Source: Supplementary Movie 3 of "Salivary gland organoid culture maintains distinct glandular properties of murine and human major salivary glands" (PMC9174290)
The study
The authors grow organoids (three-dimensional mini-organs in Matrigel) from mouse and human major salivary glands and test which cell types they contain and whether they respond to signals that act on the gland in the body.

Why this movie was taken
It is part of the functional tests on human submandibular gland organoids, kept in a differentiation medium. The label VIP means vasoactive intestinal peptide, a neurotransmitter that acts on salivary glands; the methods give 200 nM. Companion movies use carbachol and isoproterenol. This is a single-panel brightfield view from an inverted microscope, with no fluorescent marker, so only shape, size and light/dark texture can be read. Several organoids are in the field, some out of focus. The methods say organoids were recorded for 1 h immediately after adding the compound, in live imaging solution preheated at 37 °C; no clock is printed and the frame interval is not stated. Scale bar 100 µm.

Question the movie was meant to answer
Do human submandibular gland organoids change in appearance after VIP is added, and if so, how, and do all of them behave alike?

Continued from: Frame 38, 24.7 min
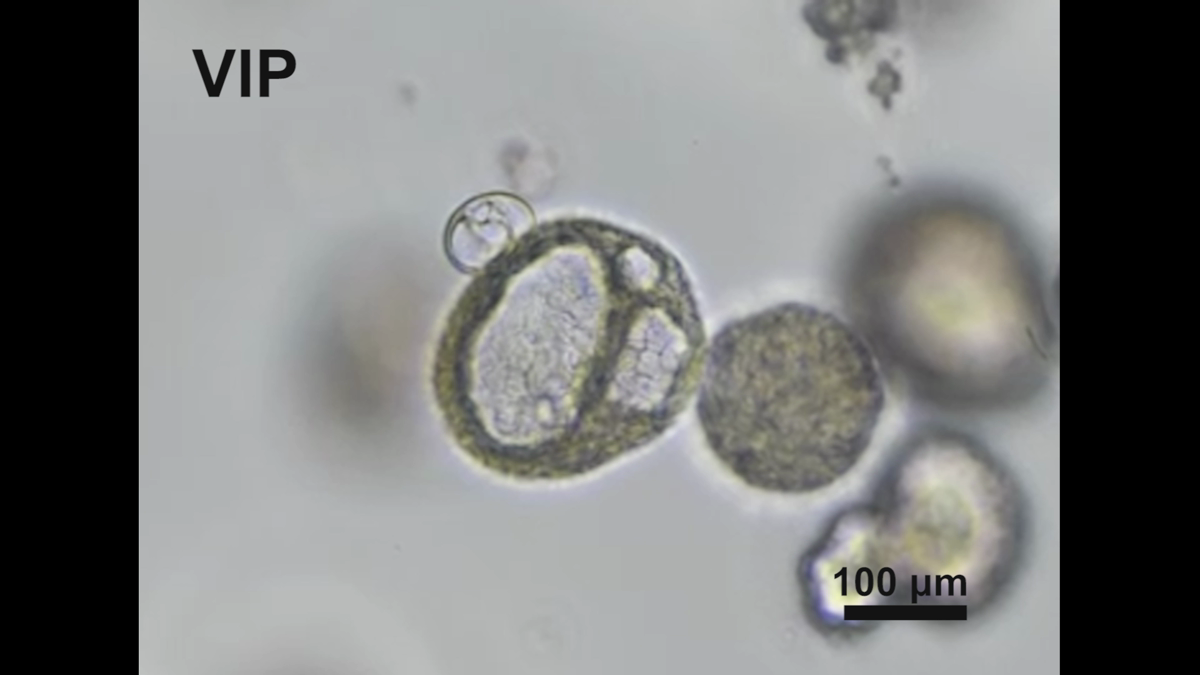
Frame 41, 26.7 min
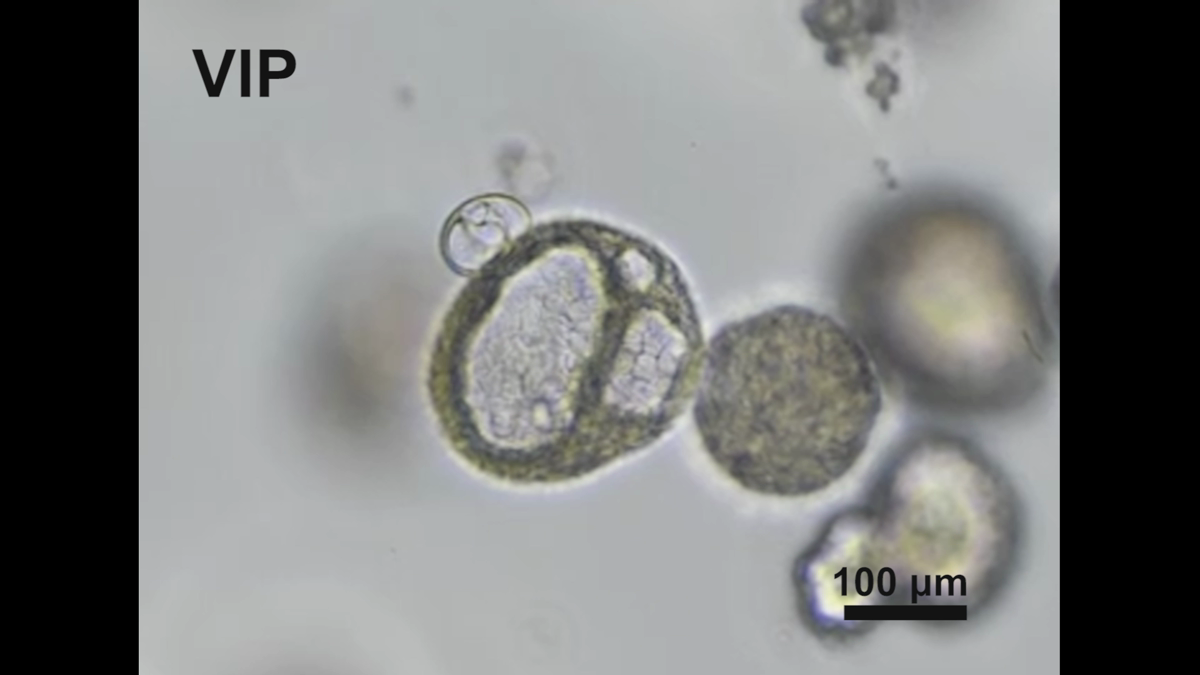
The central organoid is still secreting more than it loses. Its diameter gains about 0.7%, some 0.8 µm per minute, its largest lumen gains 3-4% in visible area, and the second lumen about 6%. Filling has therefore not stopped or settled into balance, although it is slower than in the first 12 minutes, when the diameter grew by more than 1 µm per minute. A stiffer, stretched wall, rising back-pressure or waning cAMP drive could each explain that.

The small round lumen now behaves differently: it appears to narrow by about a tenth while both large lumens widen. Its fluid may be leaking or being reabsorbed, or its walls may be squeezed by the larger cavities beside it. The septa and cell-border mesh persist, so no cavities have visibly merged. The dense neighbour, touching the swollen organoid, stays about 150 µm across without an open lumen. Sharing the same bath, it still shows no visible response.

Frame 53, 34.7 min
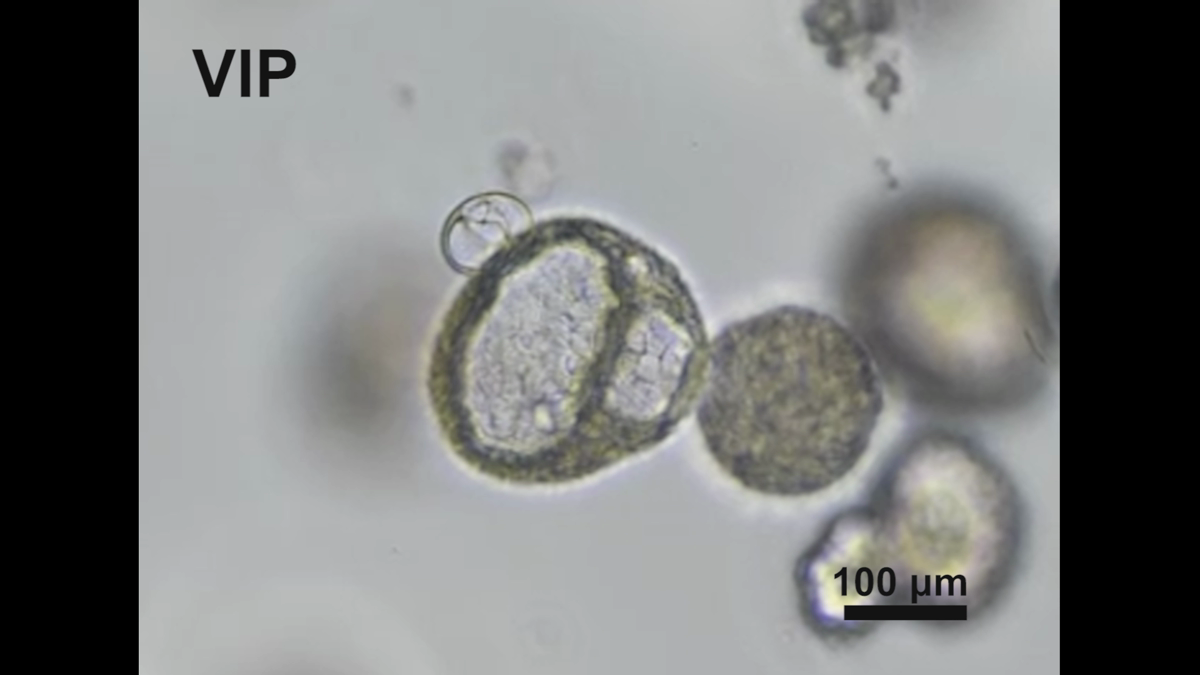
The small round lumen loses most of its fluid, the first sudden event in this organoid. It narrows a little more by 27.3 min, holds that size until 29.3 min, then by 30.7 min has shrunk to a small bright remnant in creased tissue, and it does not refill. Losing it that fast suggests a breach in its lining and not slow reabsorption. A focus change is unlikely, because the other lumens and the cell-border mesh stay sharp.

The large lumen's edge becomes angular and bulges toward the collapsed cavity at the same time, so the stretched septum probably gave way and the fluid drained into the large lumen. In MDCK cysts, too, one lumen grows as its neighbour shrinks before the junctions between them break [PMC12238380]. No opening is visible here, though. Leakage outward or into the second lumen remains possible, and the volume is too small to trace by swelling elsewhere.

The outer barrier otherwise holds: both large lumens gain another 8-9% in visible area and the organoid about 1% in diameter, to about 222 µm. Growth then levels off from about 32 min, so loss or wall tension may now nearly balance secretion. The dense neighbour remains about 150 µm across, without an open lumen.

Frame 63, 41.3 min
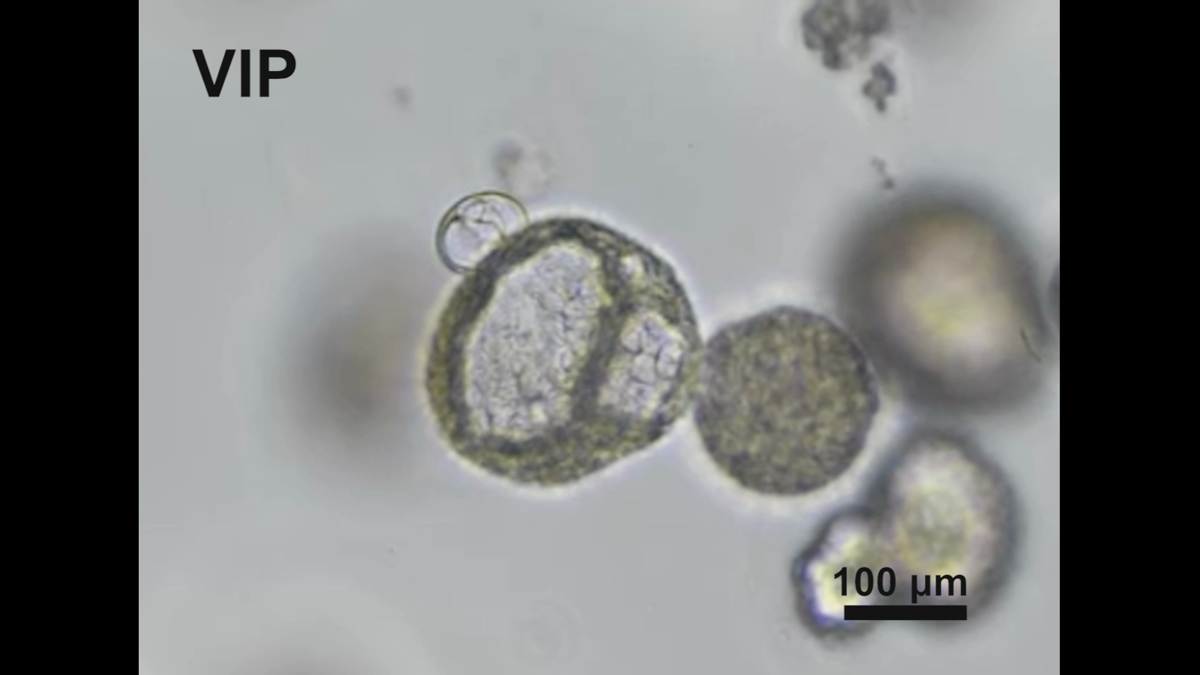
The central organoid's filling is interrupted by a second sudden change, this time in its largest lumen. Between 34.7 and about 37 min the end of this lumen farthest from the collapsed cavity pulls back and turns blunt, and the wall there becomes clearly thicker. The lumen shortens from about 185 to 166 µm and loses roughly 15% in visible area. It then regains about 5% by 41.3 min, and the outer diameter recovers slightly too, so slow net secretion probably resumed.

A step this fast points to mechanical release in a stretched lining, not slow reabsorption. The organoid narrows by about 1.4% at the same time. If it is roughly spherical, that is about as much volume as the lumen lost, so a brief outward leak that later resealed could account for the step. Passage into another cavity is less likely, because the second lumen also shrinks slightly. A slight roll of the organoid could contribute, since the cell-border mesh in the second lumen sharpens at the same time.

The septum and both large lumens persist, so the seal mostly holds. The dense neighbour still does not change.

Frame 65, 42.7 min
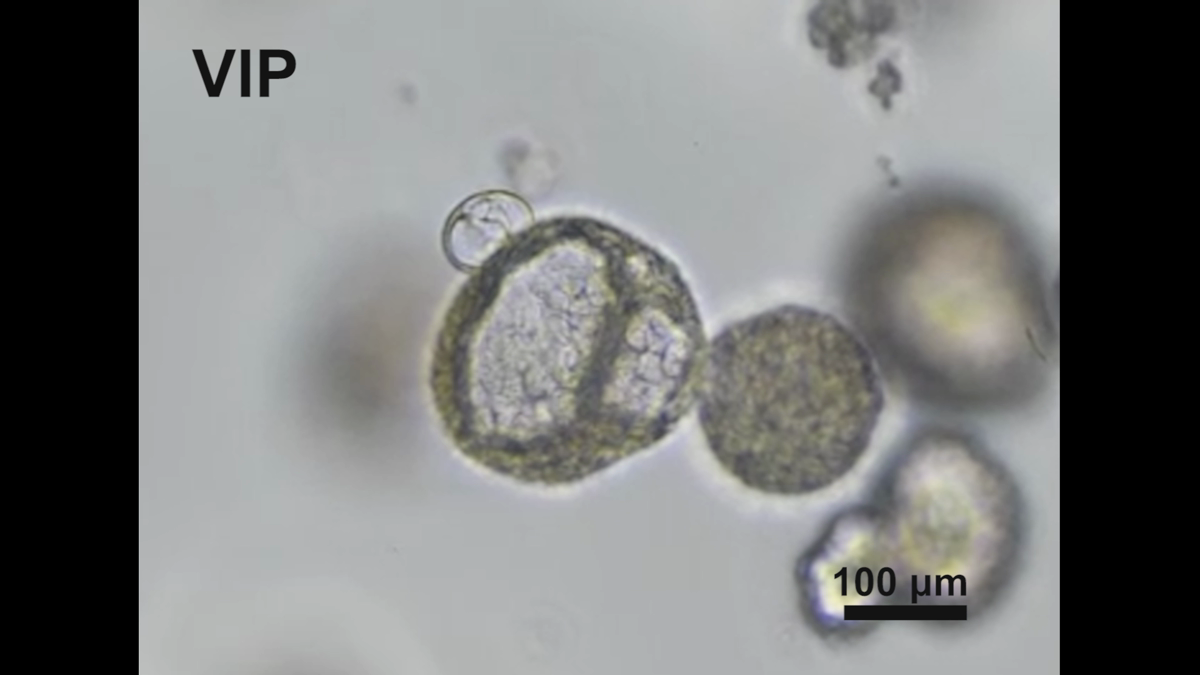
The central organoid neither fills nor empties clearly after the two sudden changes. Its diameter stays the same to within about 1%, and the large lumens change by no more than about 4%, toward smaller and close to the limit of measurement, so the small recovery of the largest lumen does not visibly continue. The blunt end and thickened wall left by the second step do not stretch back. A continuing large leak is unlikely. Weak secretion balanced by leak or wall tension would look the same, and so would secretion too slow to resolve in under two minutes.

The small bright remnant of the collapsed cavity does not reopen, and the septum and cell-border mesh persist, so the lining between the two large lumens still appears intact.

The dense neighbour stays about 150 µm across, with no lumen. It moves a few micrometres along with the central organoid and the debris, which is drift and not a delayed response to VIP.

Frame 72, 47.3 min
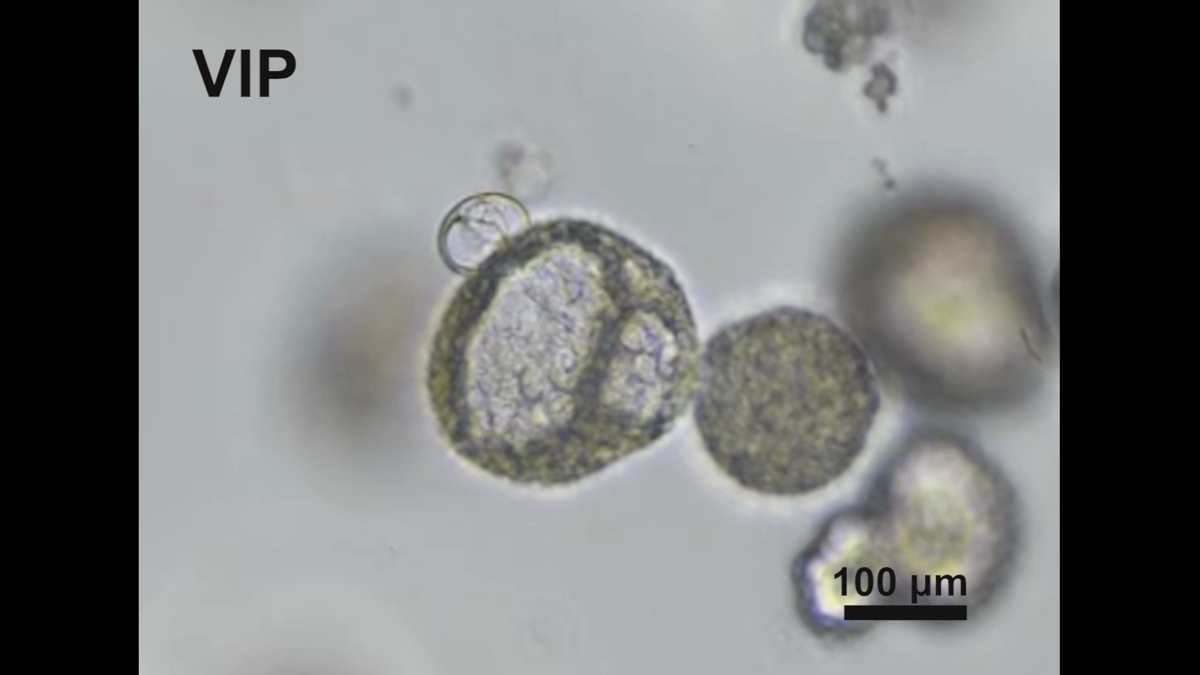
The central organoid appears to undergo a third, smaller release, this time in its second large lumen. Between 42.7 and about 44 min the side of this lumen facing the dense neighbour pulls inward, the wall there becomes thicker and paler, and the cell-border mesh rearranges into coarser, curved folds. The lumen's clear area falls by roughly 15% or more, then stays nearly steady to 47.3 min. Folds are what a stretched lining would form as tension drops, so a little fluid has probably escaped and the wall has recoiled.

The organoid narrows by about 1% and slightly eases its contact with the neighbour. The largest lumen and the septum persist, but this lumen too shrinks by about 5%, so the fluid did not simply move across. Together these fit a small outward leak, although a slight roll or focus change could contribute. Secretion no longer outpaces loss visibly, although it may continue.

The dense neighbour remains unchanged, without an open lumen, so the organoids still differ.

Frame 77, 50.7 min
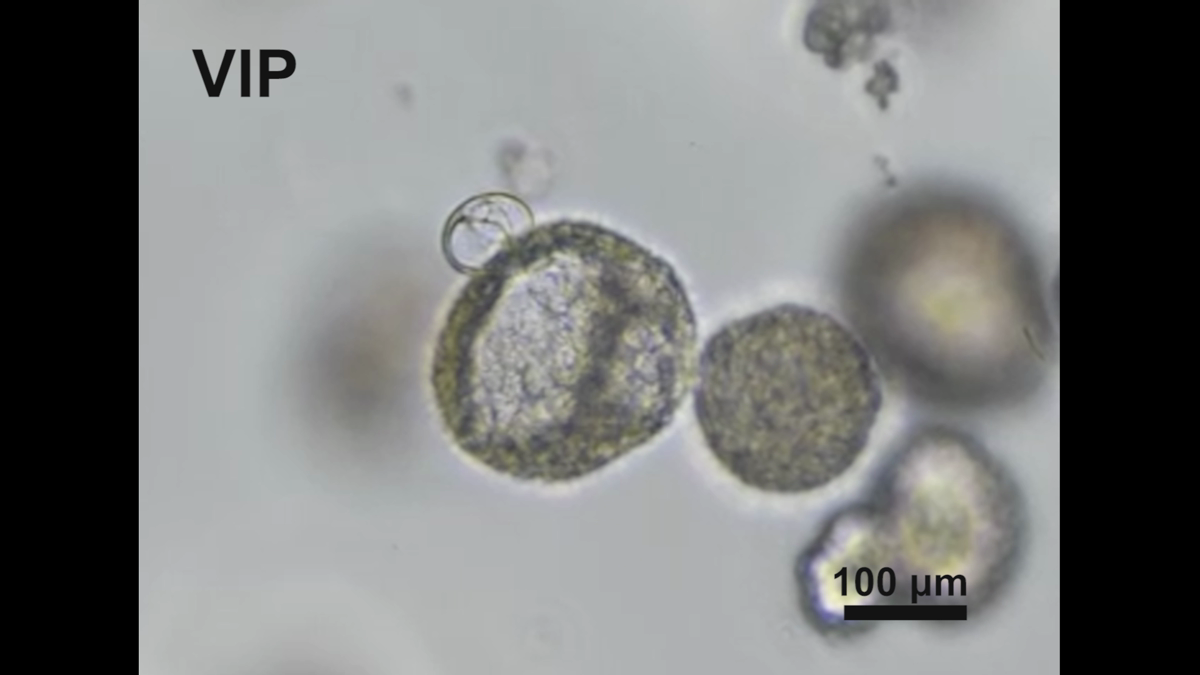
The central organoid is now losing fluid faster than it secretes it, and the outer wall moves in as quickly as in the earlier steps. From about 48.7 min the lining of its second lumen creeps inward. The cavity's clear edge dissolves into mottled tissue, and the septum beside it becomes broader and less distinct. The largest lumen also narrows on its septal side. Cells that shorten and thicken as wall tension drops would scatter more light and hide the cavity in this way.

The whole organoid ends about 2% narrower, with most of that loss between 49.3 and 50.7 min, and the attached clear sphere moves inward with the wall. This is the largest loss of outer volume so far, and it strengthens the earlier idea of an outward leak, since fluid passing only between cavities would leave the outer size unchanged. Fast reabsorption or active contraction is also possible, and a roll could account for some of the blurring. Both large lumens remain recognisable, so this is partial deflation.

The dense neighbour neither enlarges nor opens a lumen, so it still shows no visible response.

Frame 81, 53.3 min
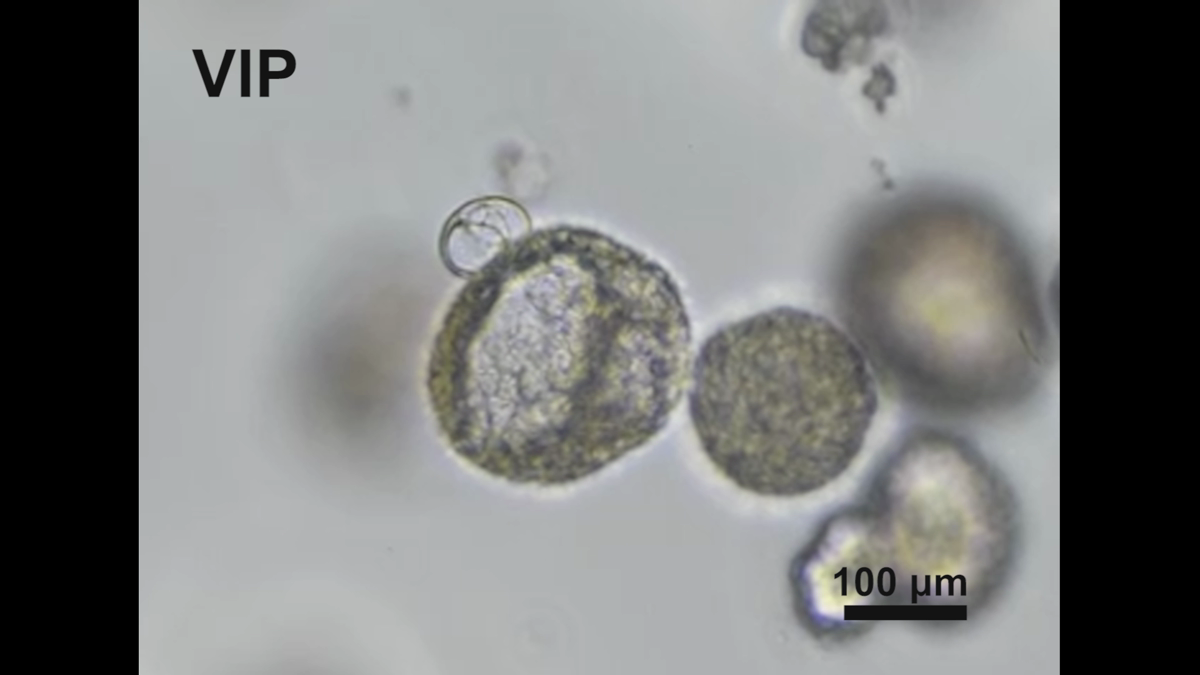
The central organoid's partial deflation eases, while its lining keeps rearranging. The outer diameter stays within about 1%, so the net loss seen up to 50.7 min has slowed or paused. Any leak may have partly resealed, or continued secretion may now roughly match the loss; lower wall tension would also reduce the outflow.

The clearest change is local. From about 52 min, the upper septum, at the end toward the attached clear sphere, loses its even, dense look and becomes paler and mottled, and the adjoining edge of the largest lumen turns inward and becomes sharper. Cells there are probably folding or thickening as the lining relaxes, although a slight roll could expose the septum differently. The second lumen stays indistinct and does not refill, while the largest remains open with its cell-border mesh.

The dense neighbour still neither enlarges nor opens a lumen. It moves with the central organoid, consistent with drift.

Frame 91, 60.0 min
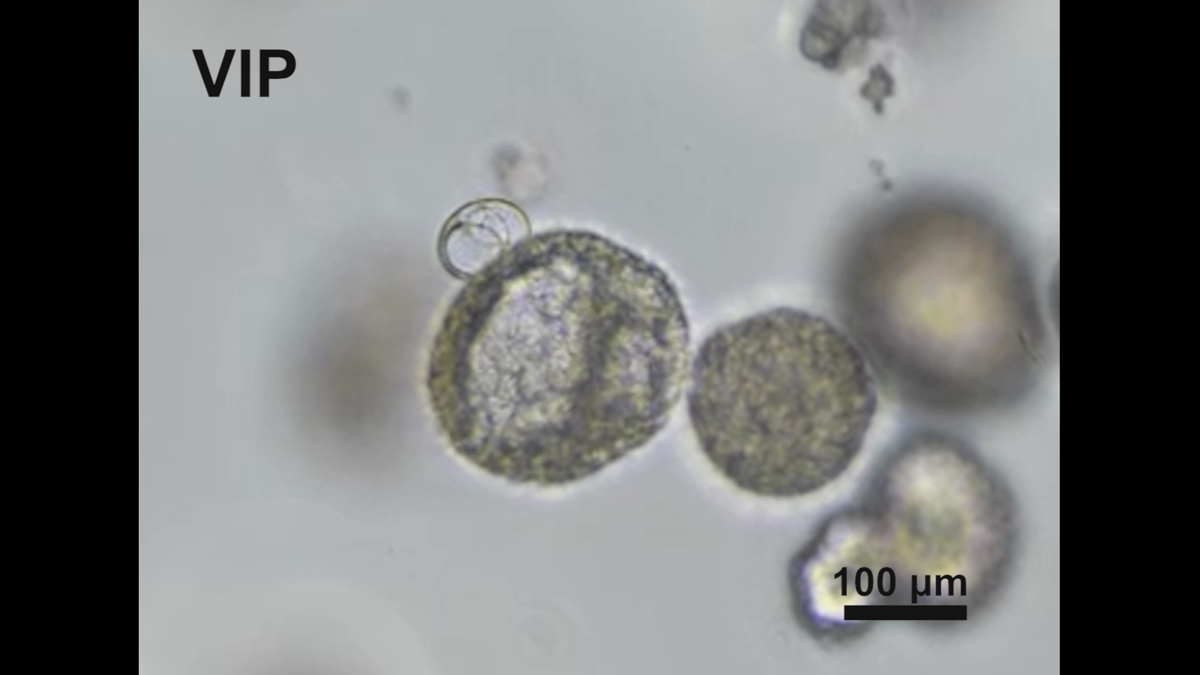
The central organoid first holds its fluid and then loses a little more at the end. Until about 58 min its outer diameter stays within about 0.5%, so any secretion that continues roughly matches the loss. In the last two minutes the wall beside the clear sphere settles inward slightly, the organoid narrows by nearly 1%, and the largest lumen shrinks at this end, its septal edge turning from sharp to mottled and the nearby wall looking thicker, as expected of cells shortening while tension falls. The loss is small and close to the limit of measurement, so a brief leak, reabsorption or a slight roll cannot be separated. The septum persists and the second lumen does not refill.

Even so, the organoid ends about 210 µm across, against about 190 µm at the start, so it keeps much of the fluid gained. The dense neighbour remains about 150 µm across, without an open lumen. The two organoids therefore differ: one swells and later partly deflates, the other shows no visible response. Whether the neighbour lacks VIP receptors, secretory capacity or merely a fillable lumen cannot be told, and VIP as the cause remains inferred without an untreated control.

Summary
A salivary organoid is a sealed epithelial ball without a duct, so net secretion should accumulate in its lumens and stretch their lining. VIP usually raises cAMP, which can drive anion secretion with water following, although this movie shows only the mechanical outcome. In the central organoid all three lumens were probably already widening by 0.7 min, and filling was unmistakable by 6 min. By 24.7 min the largest lumen's visible area had roughly tripled, its wall had thinned, and the organoid had grown from about 190 to 218 µm, so water entered from outside. Filling slowed after about 27 min and levelled off near 222 µm at 32-35 min. The small lumen began to narrow near 26 min and collapsed near 30 min. The largest and second lumens then recoiled near 35-37 and 43 min, and a larger loss followed at 49-51 min, leaving the organoid about 210 µm across at 60 min. The dense neighbour stayed about 150 µm across throughout. Times assume that the movie spans the stated hour.

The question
The movie answers it partly. One organoid clearly changes after VIP: its lumens widen and its wall thins (0.0, 12.0 and 24.7 min), then its lining recoils and it partly deflates (42.7 and 60.0 min). They do not all behave alike, because the dense neighbour neither enlarges nor opens a lumen in any of these frames. That neighbour may lack receptors, secretory capacity or just a fillable cavity, so it is not proven unresponsive. The other organoids are too far out of focus to score. Swelling fits VIP-stimulated secretion, and VIP also swells human intestinal organoids rapidly and continuously over an hour [PMC5101536]. In the companion movies one organoid given carbachol and one given isoproterenol widened by only about 4%, against 17% at the peak here, without a later deflation. Those are other stimuli in other organoids, however, and with one clear responder and no vehicle control or pre-addition recording, the movie cannot establish VIP as the cause.

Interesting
First, lumens within one organoid fill unequally and release at different times (6.0 to 47.3 min). They probably are separate compartments differing in secretory area or stiffness; I am fairly confident of the unequal filling, less of its cause. Three-dimensional imaging with a dye injected into one lumen would test connection.

Second, fluid is lost in steps separated by pauses, and the largest lumen partly refills after its first step (34.7 to 41.3 min). The outer volume lost in that step is about what the lumen lost, so a brief outward leak that reseals seems likeliest there, and septal rupture for the small lumen. Contraction, perhaps by myoepithelial-like cells, is more speculative, and rolling could contribute. Fluorescent dextran, live junction markers, actin/SMA staining and ROCK inhibition could separate these.

Third, the crisp cell-border mesh seen at 24.7 min becomes mottled by 60.0 min, while the lumens lose clarity. Cells may be thickening as tension falls, or accumulated secretion, injury or focus may change the contrast. I am confident of the change, not its meaning. Membrane and viability dyes, mucin or amylase staining, and z-stacks would help.

